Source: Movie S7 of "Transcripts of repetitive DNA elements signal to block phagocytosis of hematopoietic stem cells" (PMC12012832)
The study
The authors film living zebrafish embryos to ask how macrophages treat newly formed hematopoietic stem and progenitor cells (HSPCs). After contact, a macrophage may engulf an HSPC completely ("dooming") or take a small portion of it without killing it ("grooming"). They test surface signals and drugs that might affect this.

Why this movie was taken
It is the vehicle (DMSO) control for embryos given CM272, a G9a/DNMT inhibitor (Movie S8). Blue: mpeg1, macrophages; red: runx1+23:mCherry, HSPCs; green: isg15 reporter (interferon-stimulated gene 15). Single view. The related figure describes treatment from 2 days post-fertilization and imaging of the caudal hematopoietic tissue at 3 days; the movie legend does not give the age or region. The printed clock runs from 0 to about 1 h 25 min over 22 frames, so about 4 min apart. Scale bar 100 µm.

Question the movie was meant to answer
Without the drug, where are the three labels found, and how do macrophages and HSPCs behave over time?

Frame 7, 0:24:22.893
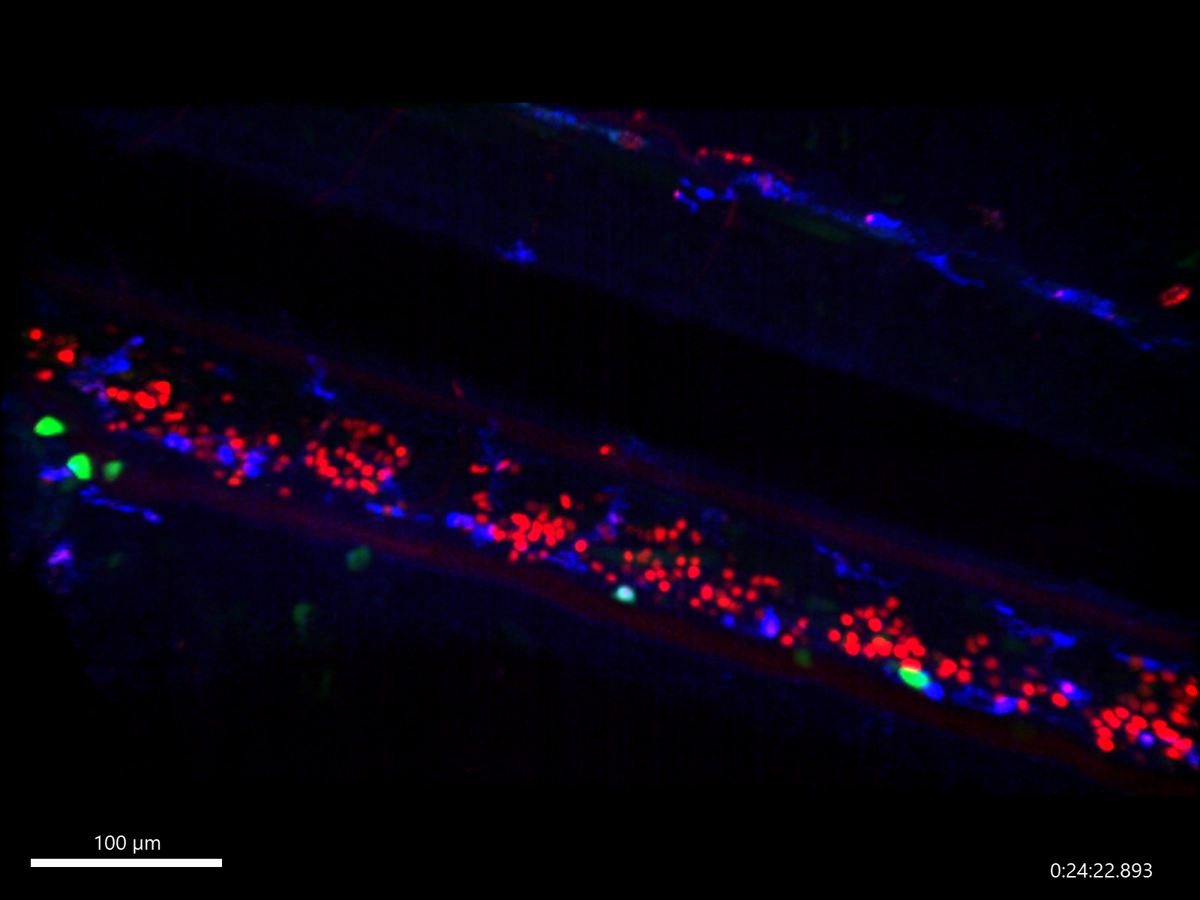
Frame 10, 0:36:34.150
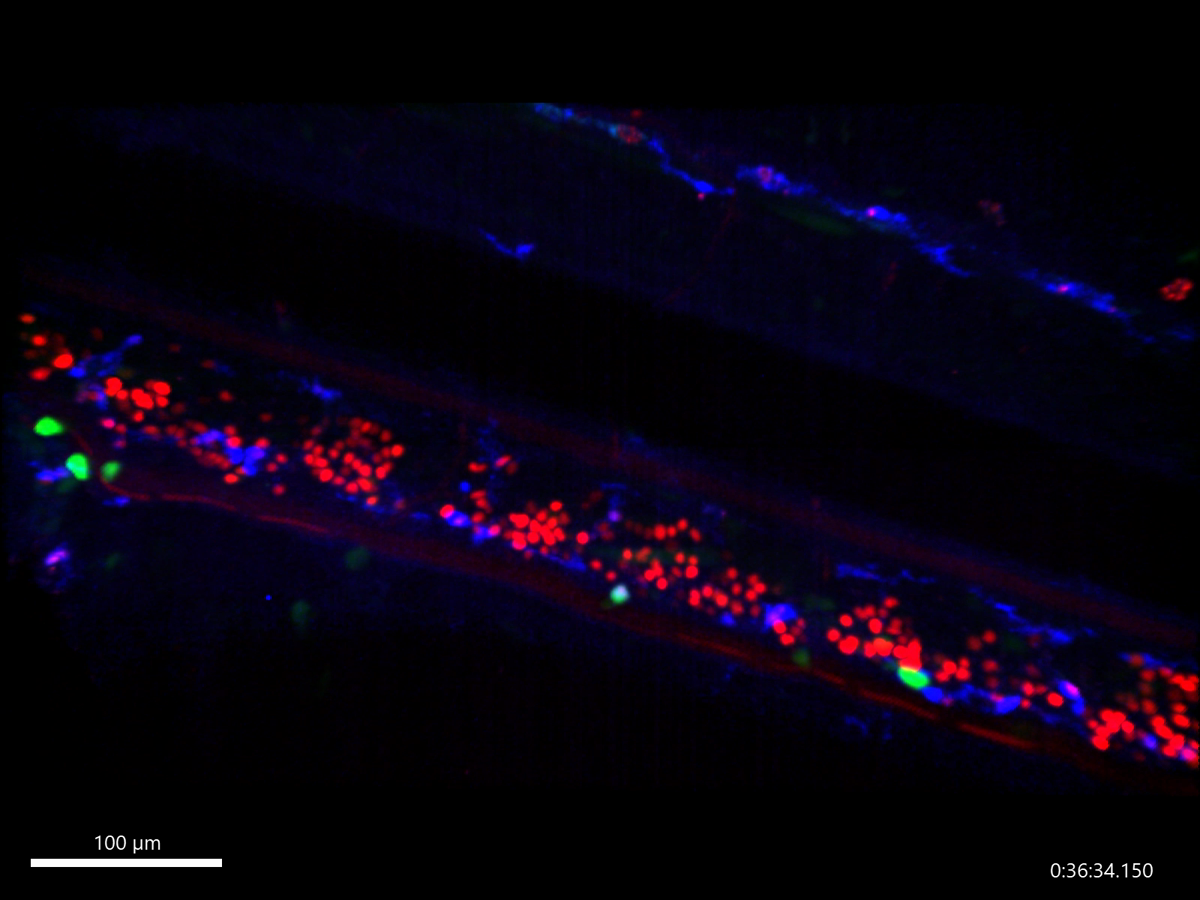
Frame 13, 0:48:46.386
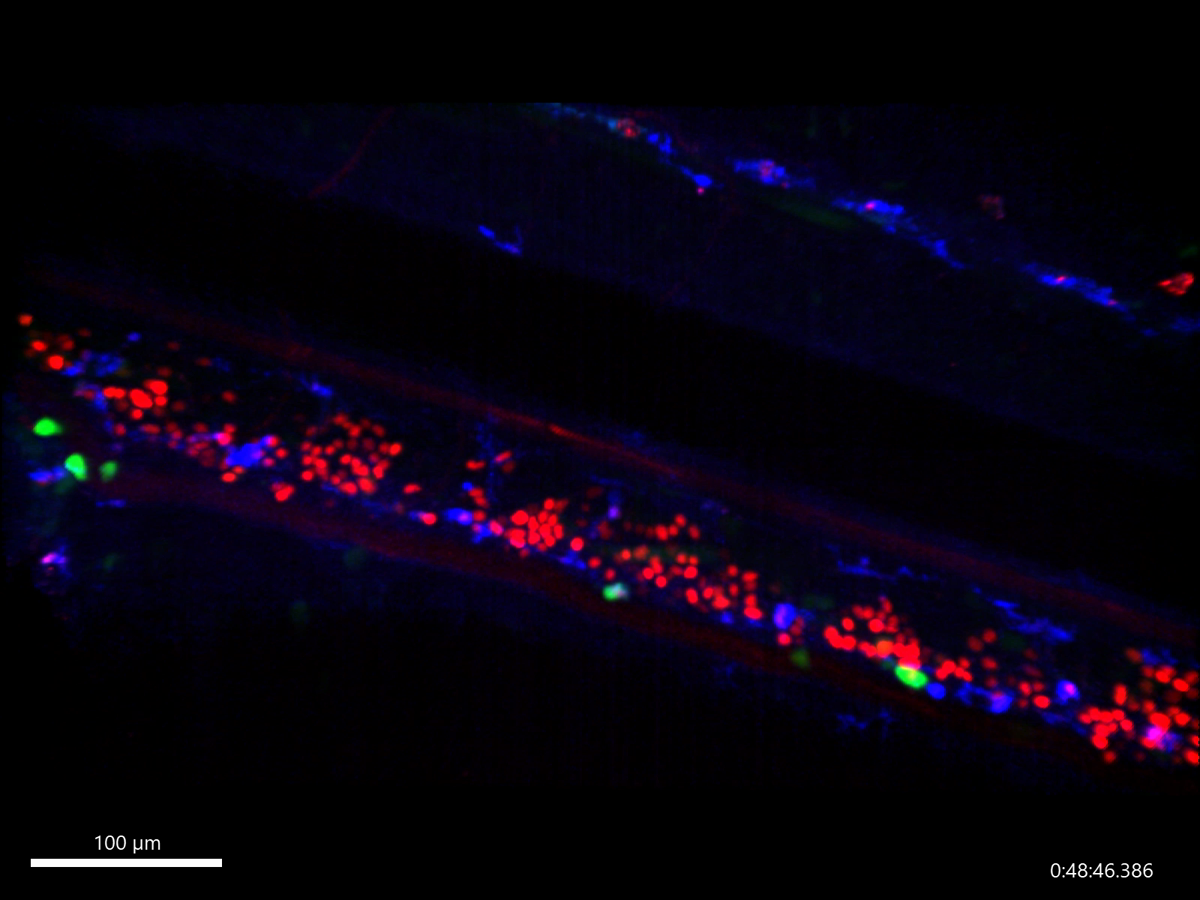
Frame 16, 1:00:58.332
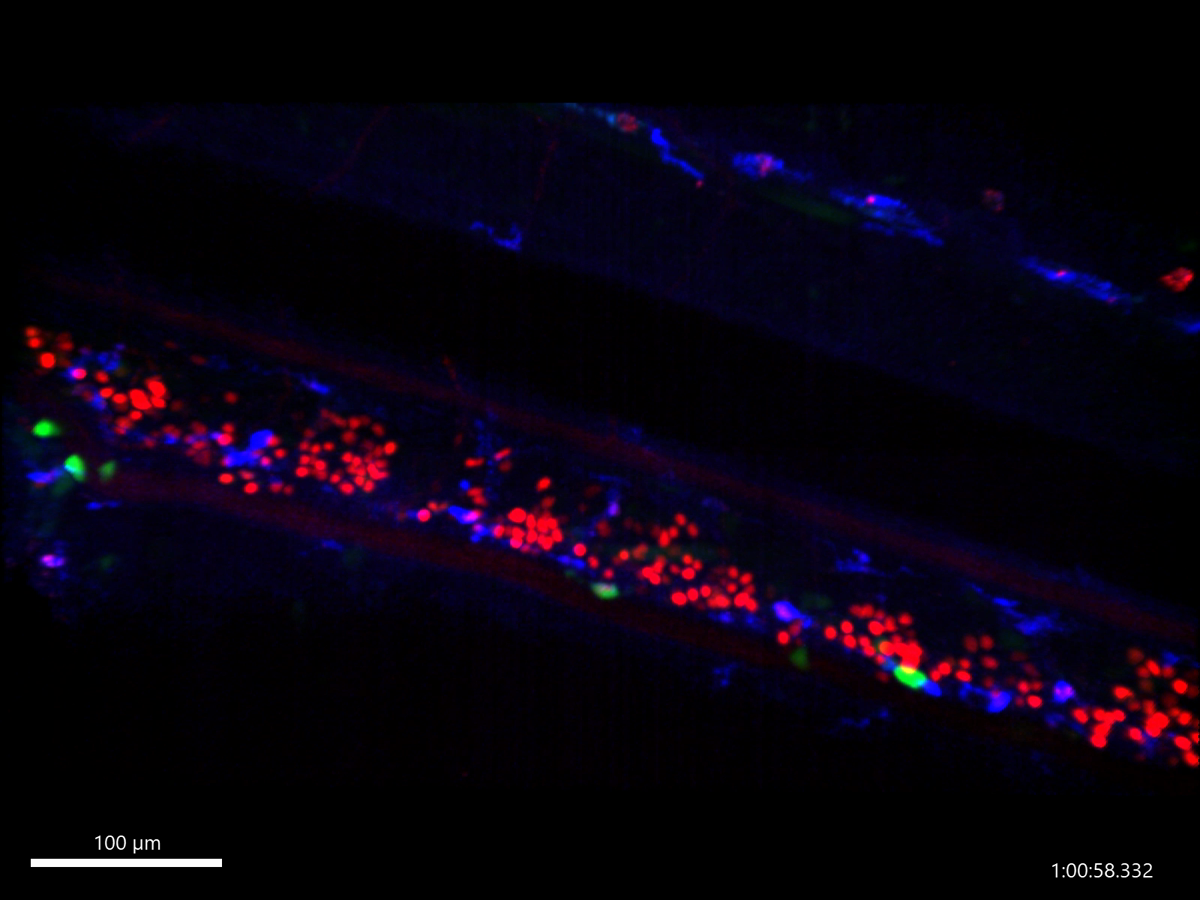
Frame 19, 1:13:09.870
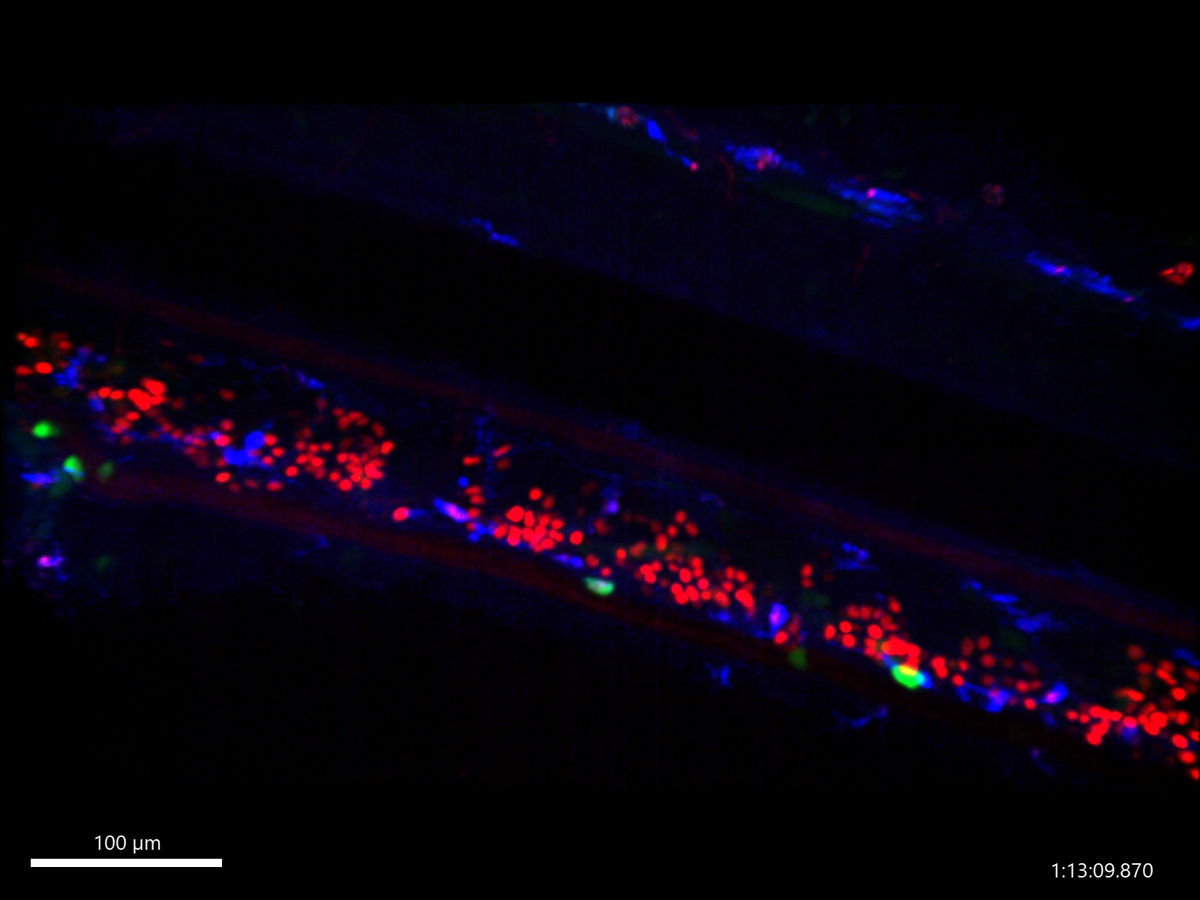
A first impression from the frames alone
HSPC newcomers appear at a spot crossed earlier by transient mCherry streaks, next to a resident macrophage. Faint, roughly vertical mCherry lines run between the niche and the dorsal vessel at about 20 and 37 min, in frames 6 and 10. Rounded mCherry cells then appear within about 10 µm of the same place from frame 17. A second cell joins, and one is no longer seen at the end. The stretched macrophage stays beside this spot, turns from oblique to parallel with the vessel, and then becomes compact and branched as the newcomers arrive. Transient streaks in such movies usually mean fast cells in blood. My inference is that a small vessel linking artery and plexus delivers HSPCs here, and the macrophage sits at the entry point where it could inspect arrivals. The notes recorded the newcomers but not the shared location with the earlier streaks. The link rests on two faint streaks and two cells.

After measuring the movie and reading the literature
Two blood progenitors appear along a faint streak
In one control zebrafish embryo two labelled blood progenitors abruptly appeared in line with faint streaks that may mark a small blood vessel, while the nearby macrophage was not seen to touch them; whether they came from blood was not tested.

Zebrafish blood stem and progenitor cells travel in blood and stop in a venous plexus in the tail. The first reader proposed that two labelled cells in this control movie came through a small vessel linking artery and plexus, where a macrophage waited.

Two limits come first. Blood delivery cannot be tested here: there is no vessel marker, flow is unresolved at 4 min per frame, and the view is a projection. The one test I could run, whether isolated arrivals favour streak paths, was null: 1 of 3 within 10 µm against 0.58 expected (p=0.48). That one is the cell under study on a path chosen at its own site; the other two were 0 of 2.

The observation itself holds, for two cells at one site in one embryo. The gap between niche and dorsal vessel shows faint red streaks near x≈815 in frames 6, 8, 10, 14 and 20. No bright cell was detected at the spot in frames 3-16, though one sat beside it in frames 1-2. One appears in frame 17, a brighter one joins in frame 19, and only the brighter one remains in frame 22. No cell was detected within 28 µm of the first in the two previous frames. They were followed for only 12-16 min, so lasting lodging is not shown.

What is the path? A line at x≈464, above background in 22 of 22 frames, crosses the dorsal vessel and curves into the niche. Similar dorsal crossings recur every 83-88 µm. This suggests intersegmental veins rather than an artery-to-plexus link. But at x≈815 the continuation above the vessel is clear in only 1 of 22 frames, so vein identity there is a guess. Movie S4 shows similar streaks; none of four other movies showed a matching arrival beside a macrophage, and three were poor tests.

The macrophage claim is not supported. Its edge was 3.5-7 µm from the spot in frames 1-6 and 9-11 µm from frame 7, before the first newcomer. It was 12-25 µm from the newcomers in frames 17-21 and 6.9 µm at the end. Contact was seen for 0 of 2 cells, although thin processes could be missed. Its shape change is real but began before the arrivals.

The text and figures checked do not discuss vessels or arrival sites; Figs S1-S3 and S5 were not opened. Arrival from circulation and early macrophage contact are known (PMC9524573), and a review describes macrophage guidance to venous capillaries (PMC6422921). The likely reading is ordinary arrival from blood at a small vessel. Vein-linked entry sites remain a weak idea that needs a vessel reporter and many embryos.

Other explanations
(1) Chance overlap of newcomers and streaks, about 15%: 1 of 3 systematic arrivals lay within 10 µm of a path (0.58 expected, p=0.48) and 2 of 3 within 20 µm (1.17 expected, p=0.34). The 1 is the cell under study, and the x≈815 path was chosen at its site, so that match is circular; the two other arrivals lay 21.5 and 11.6 µm from a path, 0 of 2 within 10 µm. (2) A cell crawled from a cluster: needs at least 28 µm in about 4 min (over 6.8 µm/min) in projection; about 12%. (3) Entry from another depth, or a projection change: cannot be excluded; about 13%; the niche outline also shifts by up to 22 px at the dorsal vessel but only 3 px at a ventral cell. (4) Second cell from division of the first: disfavoured, the first stays near 160 while the second appears at 235; its nearest neighbour, the first cell, is only about 12 px away, so it is not independent evidence of an isolated arrival. (5) Macrophage gates entry: under 5%, though thin processes below threshold could be missed. (6) Stripe artefact or macrophage bleed-through: faint fixed stripes exist, but streaks bend and flicker and survive masking; under 5%.

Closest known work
Nearest opened: PMC9524573 (keyword passages): HSPCs enter circulation, lodge in the CHT, a vascular plexus, and shortly after lodgment are contacted and scanned by a nearby macrophage. Same: arrival from circulation, macrophage nearby. Differs: no mapped entry vessel in the passages read; here no contact is seen. PMC6422921 (review, opened): VCAM+ macrophages direct arriving HSCs to venous capillaries and retain them, citing Li et al. 2018. Same: macrophage and venous site at arrival. Differs: no guidance or contact here. PMC6492262 (Li 2018) and PMC4346256 (Tamplin 2015): tried, not in the open collection, so not tested. PMC6737902: abstract opening only, about balanced intersegmental arteries and veins; not HSPC arrival. What is left as new is only the location of two cells beside one streak path.

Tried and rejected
Phase-correlation registration rejected: it gave 3 px of drift where template matching gave about 6-15 px in x; I used a fitted dorsal-vessel line and approximate x drift, so path positions carry a few µm of error. Mean and median projections do not show the x≈815 path convincingly. Enrichment of arrivals on paths: null, 3 events, partly circular. The frame 7 cell at (604,450), on the dorsal vessel beside the x≈617 crossing, is seen for one frame only and does not stay; it lay outside the test band. S3, S5 and S8 gave no usable test.

